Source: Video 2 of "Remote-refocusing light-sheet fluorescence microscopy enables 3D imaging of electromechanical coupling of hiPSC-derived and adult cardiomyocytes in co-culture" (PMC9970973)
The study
The authors place adult left-ventricle cardiomyocytes, freshly isolated from male rats, on top of a layer of human induced pluripotent stem cell-derived cardiomyocytes (hiPSC-CM, from the IMR-90 iPS line). They image the co-cultures to study how the two cell types interact electrically and mechanically.

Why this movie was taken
It is part of the widefield survey of the co-cultures at different ages. It is label-free brightfield transillumination, so there are no fluorescent markers; grey levels show absorption and scattering. Adult cells are told from the layer beneath by their stronger scattering. No electrical pacing was applied. Three panels, labelled in the frames, show different co-culture ages: day 0 (left), day 1 (middle) and day 2 (right). The clock runs from 0.0 to 49.5 s over 100 frames, about 0.5 s apart; playback is 4× real time. Scale bar 100 µm (white, right panel).

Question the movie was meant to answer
Do the cells move during the recording, which ones and when, and how do cell appearance and movement compare between cells and between the three co-culture ages?

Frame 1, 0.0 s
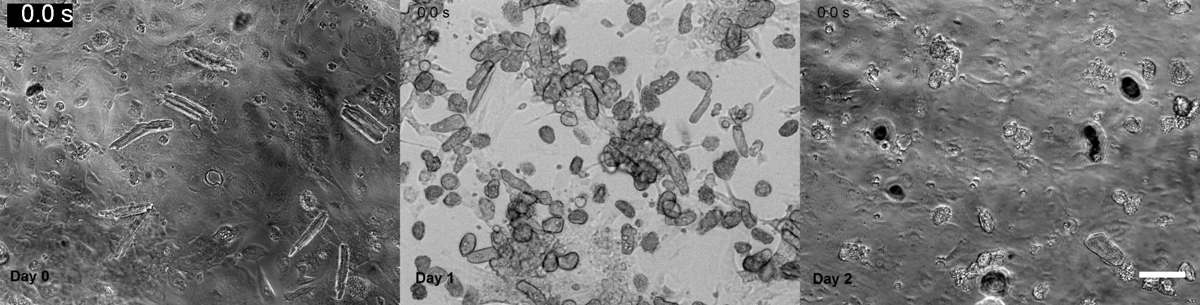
Two heart muscle cell types share each dish. Adult rat ventricular cardiomyocytes are normally rods packed with aligned sarcomeres, and strong inward-rectifier K⁺ current keeps them quiet until they are stimulated. hiPSC-CMs are immature and flatter, and typically have little of that current, so they depolarise and beat spontaneously. In both, an action potential admits Ca²⁺, which triggers further release from the sarcoplasmic reticulum and shortens the sarcomeres. With no pacing, rhythmic motion would have to start in the cells themselves. An adult cell moving with the layer could be excited through new gap junctions, or simply dragged by its neighbours; brightfield alone may not separate these.

At day 0, several adult cells keep the long, straight-sided rod form on a nearly continuous layer, suggesting intact myofibrils. At day 1, rods persist among many rounded, granular cells and clumps, and the close-up shows pale vacuole-like spots in some elongated cells; thin spindle-shaped cells lie sparsely beneath. At day 2, most adult-like cells are rounded or clumped over a continuous layer, with few elongated ones left. Rounding probably reflects hypercontracture after Ca²⁺ overload or energy loss, although early dedifferentiation is possible. These are different fields, and a single frame cannot show who is beating.

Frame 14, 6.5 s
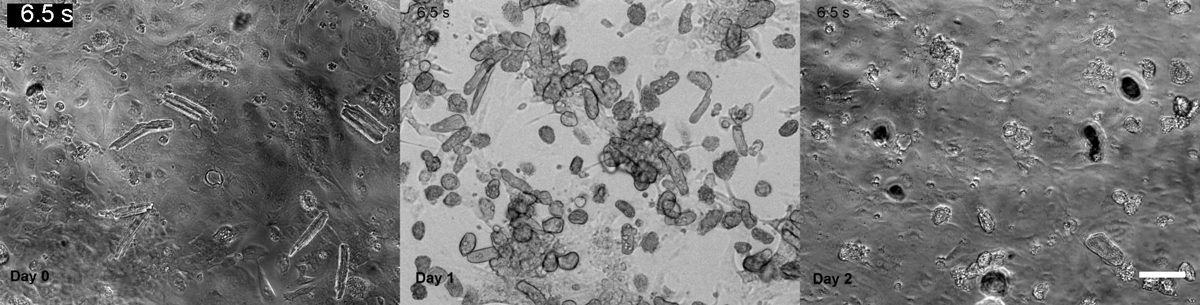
The day 2 culture has already beaten once. Between about 2.5 and 4 s the layer contracts over the whole field, peaks near 3.0 s and returns to rest. The movement is only about half a micrometre on average, several times the frame-to-frame noise, and different patches move in different directions, which fits a contracting sheet rather than stage drift. The hiPSC-CMs are therefore mechanically active and probably pace themselves. Adult-like cells on top ride with this beat, and one granular cell also jerks alone at 1.5 and 5.5 s, which fits Ca²⁺ release of its own.

At day 1 the clumps do not contract together, but single cells do. The rod at the lower clump's left edge shortens by nearly a fifth at 5.5 s, nudging the oval cell attached to it, and a separate rod on the right twitches at 1.0 and about 6 s. The day 0 rods and layer stay still. In paced adult rat myocytes a twitch shortens the cell by about 5-6% (PMC9410105), so such a twitch should be just visible here. No cell rounds up.

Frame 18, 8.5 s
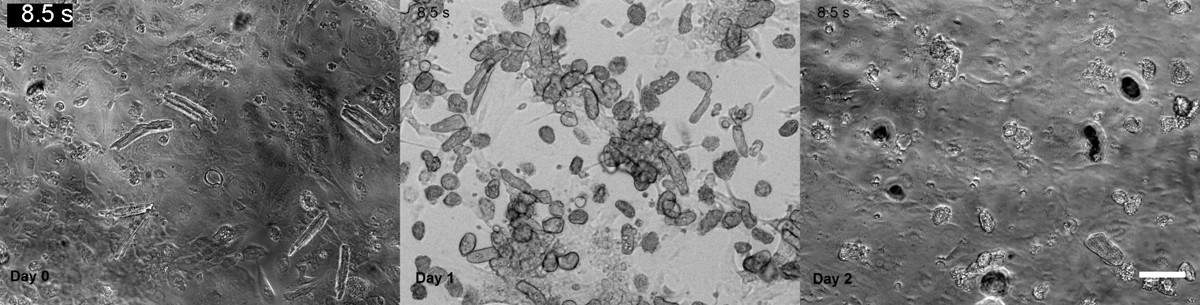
The day 0 culture beats. From 7.5 s the layer contracts over the whole field, by roughly half a micrometre on average and up to about one, and it is still contracted at 8.5 s. One adult cell twitches with it. The slightly bent rod left of centre is about a fifth shorter at 7.5 s, with both ends drawn inward, and is within 3% of its resting length by 8.0 s. So the rod contracts and relaxes while the layer is still tightening.

That order argues against towing: the layer moves far too little to shorten a rod by nearly 30 µm, and towing would last as long as the layer's pull. Excitation reaching the rod from the layer would explain it, with adult myofilaments and Ca²⁺ removal running faster than in the hiPSC-CMs. A spontaneous Ca²⁺ release that happened to coincide, or activation by stretch, remains possible from one event. The straight rod beside it changes length by less than 1%, in step with the layer, so it may only be carried.

The day 1 clumps and the day 2 layer rest.

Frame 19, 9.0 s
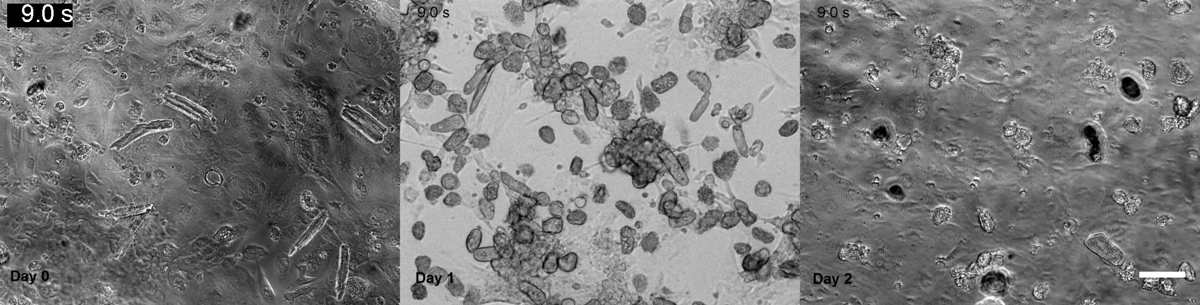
The day 1 culture contracts across the field, its first shared movement. Over half a second the lower clump draws in its neighbours: the oval cell at its left edge shifts about 16 µm toward it, the rod beneath that cell loses over a quarter of its visible length, and the rod above the clump slides inward. The large central clump tightens too. The thin cells below the lower clump move by about 4 µm, so the layer takes part, while some isolated cells barely move, so this is not stage drift.

The oval cell keeps its shape, which suggests passive towing. Several adult-like cells shorten themselves: the long vacuolated rod at the central clump by nearly a fifth, a rod standing to the left of the clumps by about 15%, and a small vacuolated rod above the central clump by about 11%. Such spread-out cells acting within one sample fits shared excitation, probably started by spontaneously active hiPSC-CMs, although stretch could also activate cells.

At day 0 the layer stays contracted and begins to relax, with the bent rod already back at rest length. The day 2 layer rests.

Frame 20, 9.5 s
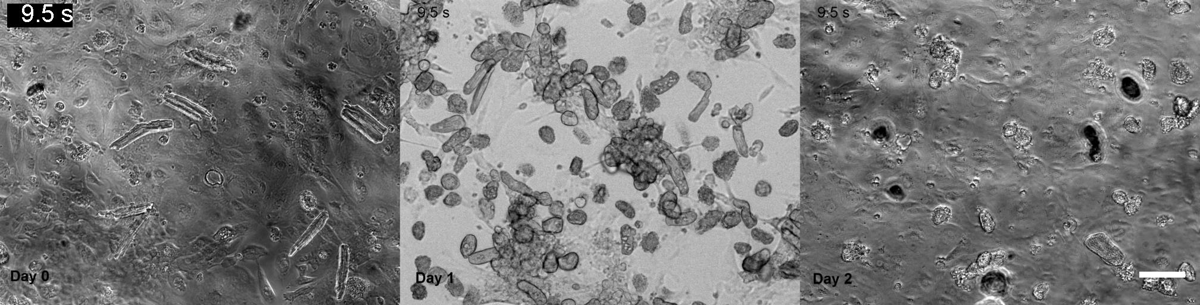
The contraction in the day 1 culture relaxes, so it was a twitch rather than lasting contracture or cell migration. The oval cell at the lower clump's left edge moves most of the way back, stopping 3-4 µm short of its resting place. The rod beneath it regains almost all of its length, the upper rod slides back slightly, and the central clump looks less dense. The rod to the left of the clumps and the long vacuolated rod lengthen as well, as expected if they had shortened themselves.

Pull and release fit within about 1 s for these adult-like cells. Probably Ca²⁺ is returned to the sarcoplasmic reticulum and extruded from the cells, cross-bridges detach, and elastic recoil restores the shape. One cycle does not establish a rhythm or identify the driver.

At day 0 the layer relaxes more slowly than its bent rod did, still partly contracted 2 s after its beat began. At day 2 the layer rests, but at least two single cells jerk at this moment without it.

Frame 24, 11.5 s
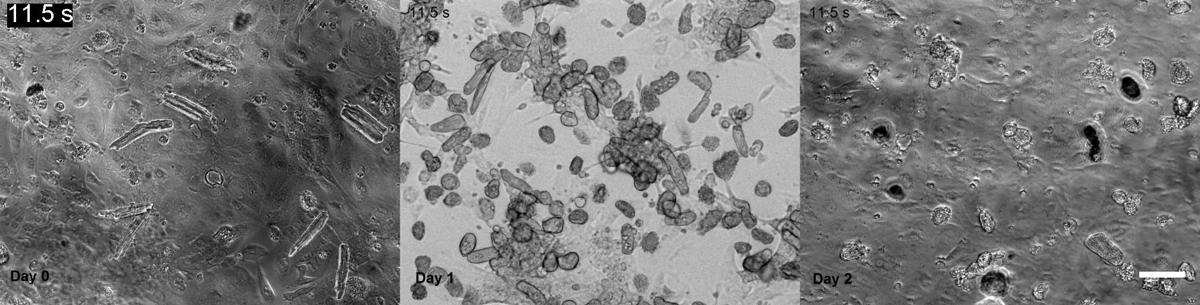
The day 1 culture finishes relaxing and then rests. By 10.0 s the oval cell at the lower clump's edge has crept outward by roughly another 3 µm. It then holds position through 11.5 s, as do the upper rod and both clumps. Most of the recoil was fast, with a small slow tail, as expected when the last cross-bridges detach and stretched attachments settle.

No second shared contraction appears in the next 2 s, and none was seen in the 8.5 s before the first. hiPSC-CMs often beat about once every 1-2 s, so a regular rhythm at that rate is unlikely here. Slow or irregular automaticity fits better.

At day 0 the layer also finishes relaxing, reaching rest by about 11 s. Its beat lasted some 3 s, several times longer than the bent rod's twitch, which fits slower Ca²⁺ removal and weaker myofibrils in immature cells. The bent rod stays at rest length. The day 2 layer is quiet between beats, while a granular cell on it jerks again on its own at 11.5 s.

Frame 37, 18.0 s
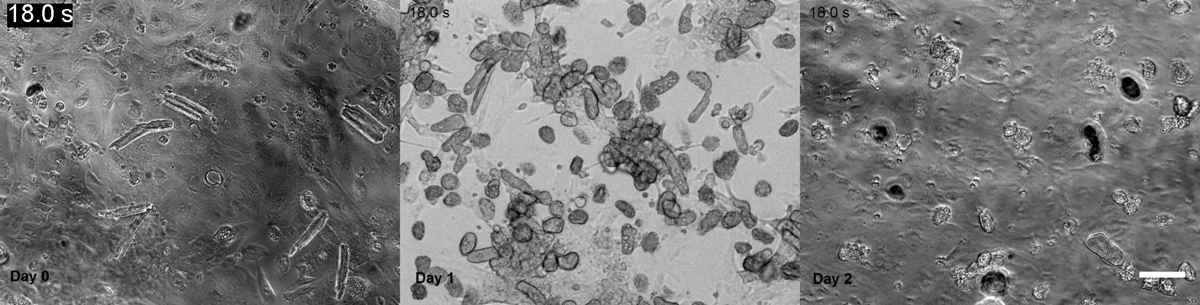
The day 2 layer beats a second time. It contracts across the field at 12.5 s, holds to about 13.0 s and is back at rest near 14.5 s, almost 10 s after its first beat, with the same pattern of local displacements. That repeat makes a slow, self-started rhythm in the hiPSC-CM layer likely. The one elongated adult-like cell in the field compresses by just under 1% with it, so carriage by the layer is enough to explain its motion.

At day 1 no shared twitch follows, but cells fire locally. The lower-right clump and the S-shaped cell near it contract at about 16.5 s. The rod at the lower clump's left edge shortens by nearly a fifth at 17.5 s, pulling the oval cell about 9 µm, and both are back by 18.0 s. The separate rod on the right twitches at 12.5 and 18.0 s. These unsynchronised events fit Ca²⁺ release within individual cells, and none recruits the rest.

The day 0 layer and rods rest throughout.

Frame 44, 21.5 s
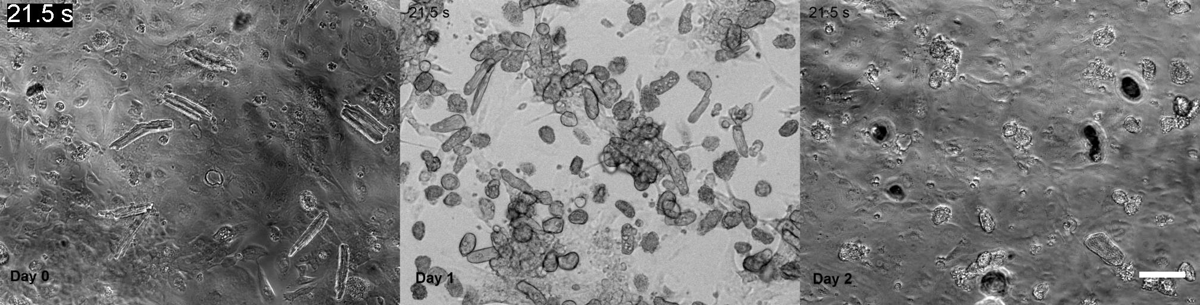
The day 0 culture beats again, 11.5 s after the first time, and the bent rod twitches with it again. At 19.0 s the layer contracts over the whole field and the rod is about 16% shorter. By 19.5 s the rod is back near rest length, while the layer tightens on to about 20 s and is still relaxing at 21.5 s. A ragged rod above the straight one also shortens by about 6% in the same sample. Two beats with the rod twitching on both make coincidence unlikely. Excitation shared with the layer, probably through new contacts, is the simplest reading, although stretch could also trigger the rod.

The straight rod again changes by less than 1%, so it may be uncoupled, damaged or simply held down.

At day 1 there is no shared twitch, extending that gap to about 12 s. A few cells in and around the clumps shift briefly on their own. At day 2 the layer rests, and a small rimmed cell on it contracts alone at about 19 s, some 6-7 s after the last layer beat.

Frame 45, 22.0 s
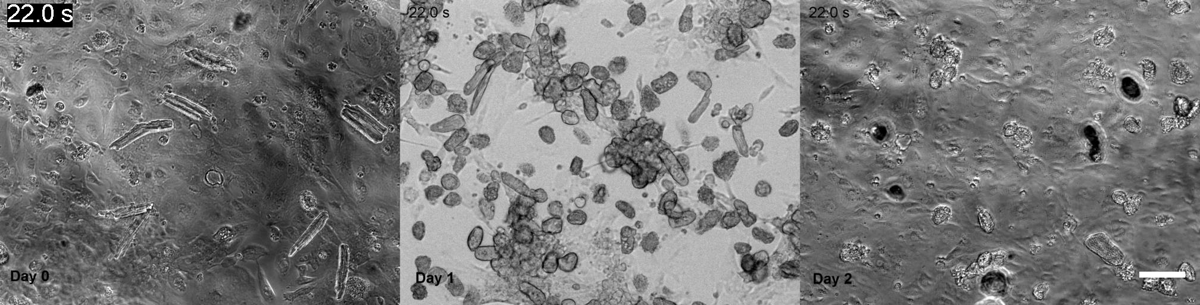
The day 1 culture contracts again, and the repeat makes a recurring, self-started twitch more likely than a one-off. Within half a second the lower clump pulls on the same cells in much the same directions as at 9.0 s. The oval cell moves inward by about 21 µm, the rod beneath it loses about a quarter of its visible length, and the upper rod slides toward the clump. A rounded cell at that rod's end follows, opening a gap from its neighbour. Some isolated cells stay put.

The same adult-like cells shorten as before and by similar amounts: the long vacuolated rod by about 18%, the rod to the left by about 16% and the small vacuolated rod above the central clump by about 12%. This near-synchronous firing fits excitation passing through connected cells, though half-second sampling cannot resolve order or spread. The 13 s between shared twitches fits slow pacemaking, probably by hiPSC-CMs, but two events do not prove regularity.

The day 2 layer begins its third beat now, again almost 10 s after the last; as a separate dish, its timing match with day 1 is chance. The day 0 layer is finishing its relaxation.

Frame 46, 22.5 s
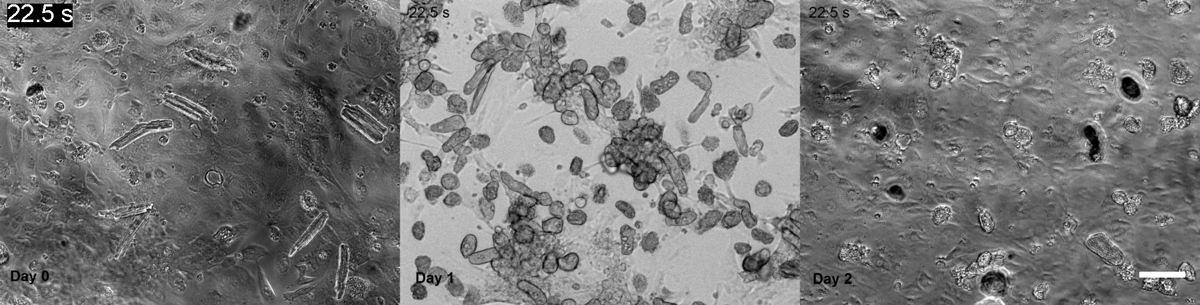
The day 1 culture relaxes again, completing a second twitch much like the first. Within half a second, the oval cell at the lower clump's edge moves back out by about 18 µm. The rod beneath it regains most of its length, and the rounded cell at the upper rod's end slides back, closing the gap to its neighbour. The central clump loosens too. This quick return fits Ca²⁺ removal, cross-bridge detachment and elastic recoil.

The short rod left of the clump lengthens by about 14%, while cells touching it barely move. It did the same at 9.5 s, so it is probably relaxing from its own contraction rather than being towed. That supports shared excitation reaching at least this adult-like cell; coincident spontaneous Ca²⁺ release on both twitches is less likely, though hidden attachments remain possible.

At day 2 the layer is at the height of its third beat. The granular and elongated cells move with it by a micrometre or less. The day 0 layer and rods are back at rest.

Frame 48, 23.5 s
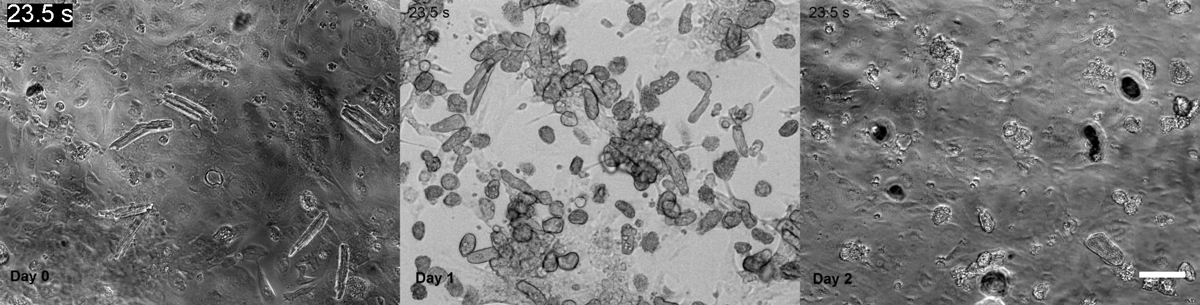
The day 1 culture completes its second relaxation and settles at rest. By 23.5 s the oval cell at the lower clump's edge has crept outward by perhaps another 2-3 µm, close to the flicker, and then holds. The first twitch ended with a similar small tail, so both events probably share a fast active phase followed by slow settling as the last cross-bridges detach and stretched attachments recoil. The return to nearly the same resting layout argues against residual contracture or cells being permanently pulled into the clump.

No immediate second beat follows, so this looks like another single twitch rather than the start of a burst, within the limits of half-second sampling.

The day 2 layer relaxes over the same second, ending its third beat about 2 s after it began. The day 0 layer and rods stay at rest. So hiPSC-CM layers in two different dishes relax over seconds, while the adult-like rods that twitch return within about half a second.

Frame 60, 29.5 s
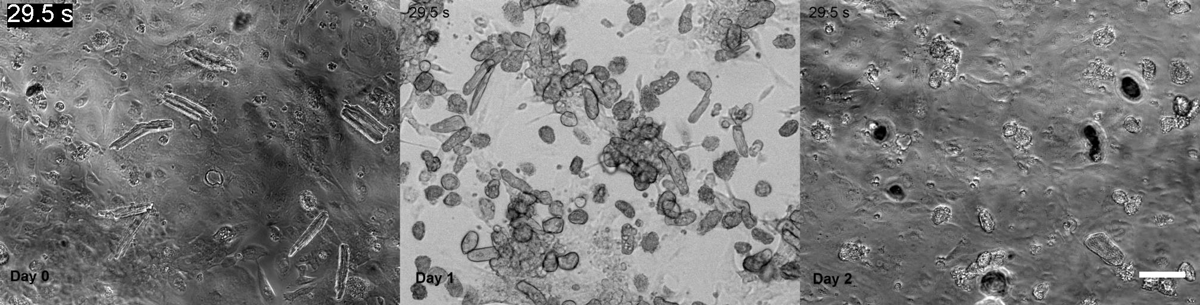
The day 1 culture makes no shared twitch for about 7 s, but individual cells contract. A tapered rod to the left of the clumps shortens by about 12% at 24.5 s and recovers by about 25.5 s, with its neighbours still. The separate rod on the right twitches again at 28.0 s. Then the rod at the lower clump's edge shortens by about 7% at 28.5-29.0 s and the oval cell on it shifts 3 µm, reaching 6 µm at 29.5 s. Cells in the upper-left cluster also shift at 29.0 s.

The same rod contracted by itself at 5.5 and 17.5 s without recruiting the culture, so this is probably another local event, fitting Ca²⁺ release from an overloaded sarcoplasmic reticulum that refills between beats. It could also be the first sign of a wider contraction, since its neighbours are attached to it.

The day 0 and day 2 layers rest between beats. The rimmed day 2 cell contracts alone at about 29 s, roughly 7 s after the last layer beat, as it did before.

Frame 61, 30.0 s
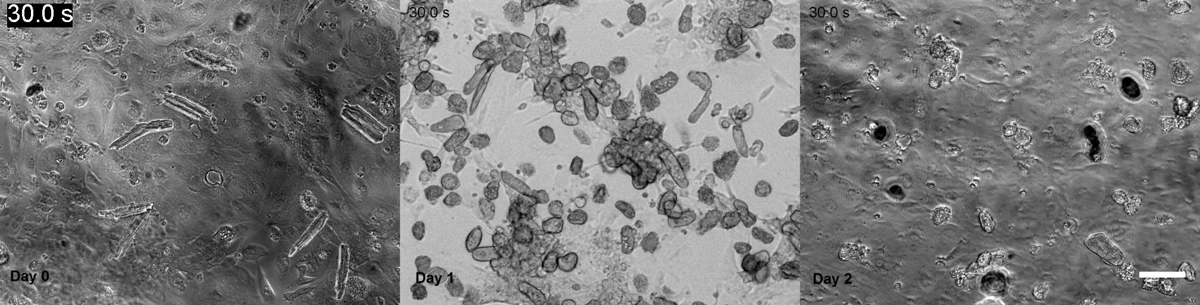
The day 1 culture contracts together a third time, 8 s after the last shared twitch rather than 13 s. That favours irregular automaticity over a steady pacemaker. The local contraction at the lower clump's edge preceded it by over a second; it may have triggered this early beat, but the same rod's solitary contractions at 5.5 and 17.5 s were not followed at once by one.

This twitch shows clearly that an adult-like cell shortens itself. The vacuolated rod beside the central clump keeps its clump-side end in place while its free end retracts, roughly 15% of its length, as on the two earlier twitches. Simple towing would have moved both ends. The S-shaped cell further right straightens and thickens. The rod to the left shortens by about 15% again. Some isolated cells stay put.

Near-simultaneous activity across the field fits excitation passing through connected cells, but stretch remains possible. The thin cells of the layer have moved only about half as far as in the earlier twitches, so this frame probably caught the rising phase.

The day 0 and day 2 layers are at rest.

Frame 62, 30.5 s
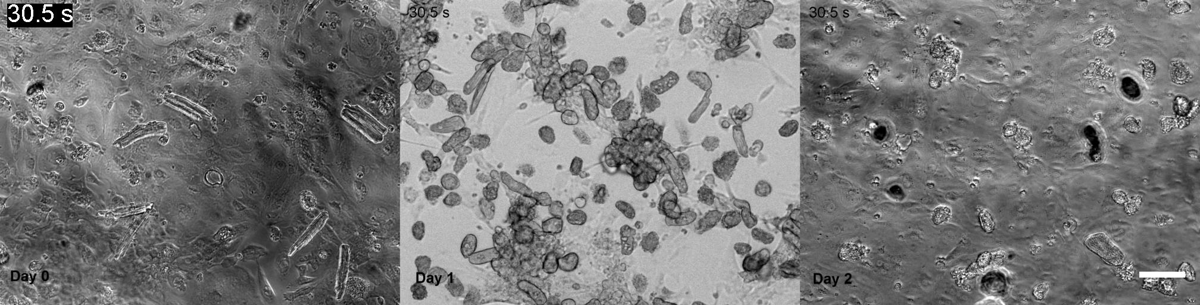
In the day 1 culture the adult-like rods relax while the layer is still contracting. At the lower clump the oval cell swings back out and the rod beneath it lengthens, and the vacuolated rod's free end re-extends. Meanwhile the thin cells beneath and around the clumps move further from rest than at 30.0 s, by nearly 4 µm below the lower clump. The rods' twitch is therefore shorter than the layer's, which fits fast Ca²⁺ handling in adult cells and slower handling in hiPSC-CMs, and makes simple towing by the layer a poor explanation for the rods.

At day 0 the culture beats a third time, again 11.5 s after the last. The whole layer contracts, and in the same sample the bent rod is about 16% shorter and the ragged rod above about 5% shorter, while the straight rod hardly changes. The bent rod has now twitched with every layer beat so far. That supports pacing of the rod by the layer, electrically or through stretch, rather than sporadic Ca²⁺ release of its own.

The day 2 layer rests.

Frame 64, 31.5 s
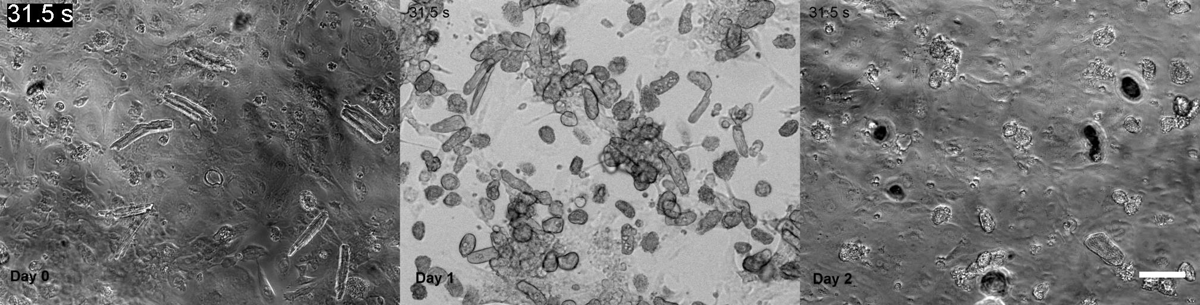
At day 0 the bent rod relaxes while the layer around it stays contracted. The rod regains almost all of its length by 31.0 s, both ends moving outward in opposite directions, which fits sarcomeres re-lengthening within the cell. The layer reaches its greatest displacement at 31.0-31.5 s. The same order followed the beats at 7.5 and 19.0 s, so the adult rod makes one brief twitch per slower layer beat, at intervals of 11.5 s. One-to-one following like this is expected if the hiPSC-CM layer sets the pace and the adult cell is excited by it. Gap junctions are the likely path, but the frames cannot exclude stretch as the trigger. The rod's full return to length each time argues against hypercontracture.

Other rods at day 0 deform by about 1-2% in step with the layer, which carriage alone could explain.

At day 1 the layer and clumps complete their relaxation more slowly than the rods and approach their resting layout, with no immediate fourth twitch. The day 2 layer rests.

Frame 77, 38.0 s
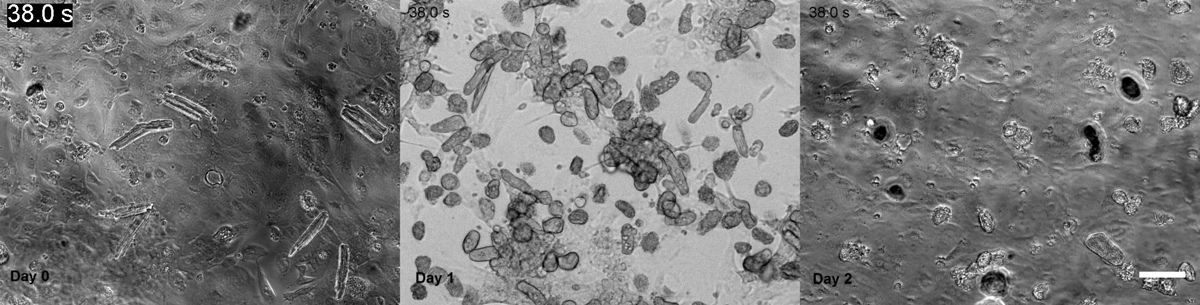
At day 0 two adult rods twitch without the layer. After the layer has relaxed, a rod in the lower left shortens by about 6% at 33.5 s, and one in the lower right by over a fifth at 35.0 s, mostly recovered at 35.5 s. Their neighbours and the layer stay still. Unlike the bent rod's beat-locked twitches, these look spontaneous, fitting Ca²⁺ release from an overloaded sarcoplasmic reticulum. So both kinds of activation occur in one dish.

The day 2 layer beats a fourth time from 32.0 to about 33.5 s, 10 s after its third, so its rhythm is steady.

At day 1 there is no shared twitch. Some cells of the lower and central clumps shift at 36.5 s, including the rounded cell by the upper rod. The rod at the lower clump's edge then contracts, about 7% at 37.5 s and 13% at 38.0 s, taking the oval cell about 9 µm. It acted alone at 5.5 and 17.5 s, and the upper rod and central clump do not join now, so this is probably local Ca²⁺ release rather than a fourth shared beat.

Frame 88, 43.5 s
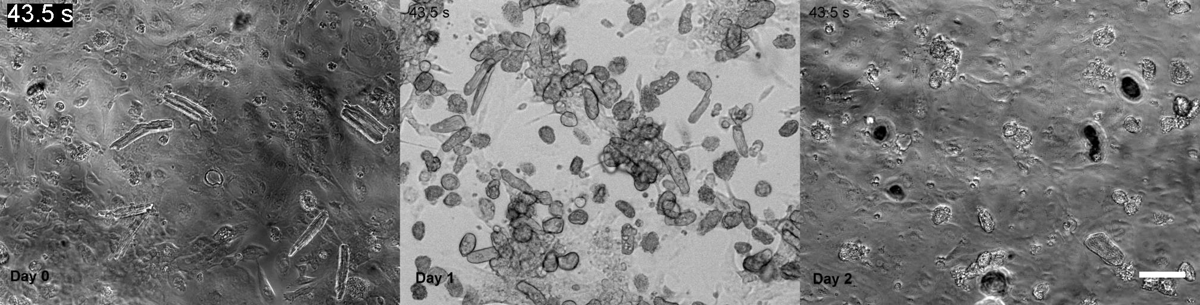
The day 0 culture beats a fourth time, and its timing separates the rod from the layer best. At 41.5 s the bent rod is already about 17% shorter while the layer has covered only about a quarter of its movement. By 42.0 s the rod is still 7% short, and by 42.5 s it is back, just as the layer reaches its peak. The rod thus contracts ahead of most of the layer's pull, so it is not being towed, and large stretch is not needed to set it off. Electrical excitation shared with the layer becomes the most likely cause. The interval is again about 11 s.

The day 2 layer makes its fifth beat from 41.5 to about 43 s, keeping its rhythm of nearly 10 s.

At day 1 the rod at the lower clump's edge and the oval cell are back at rest by 39.0 s, without a shared twitch, which confirms a local contraction. At 40.5 s cells of the upper cluster and the lower-right clump contract briefly, again without recruiting the rest. The culture otherwise rests to 43.5 s.

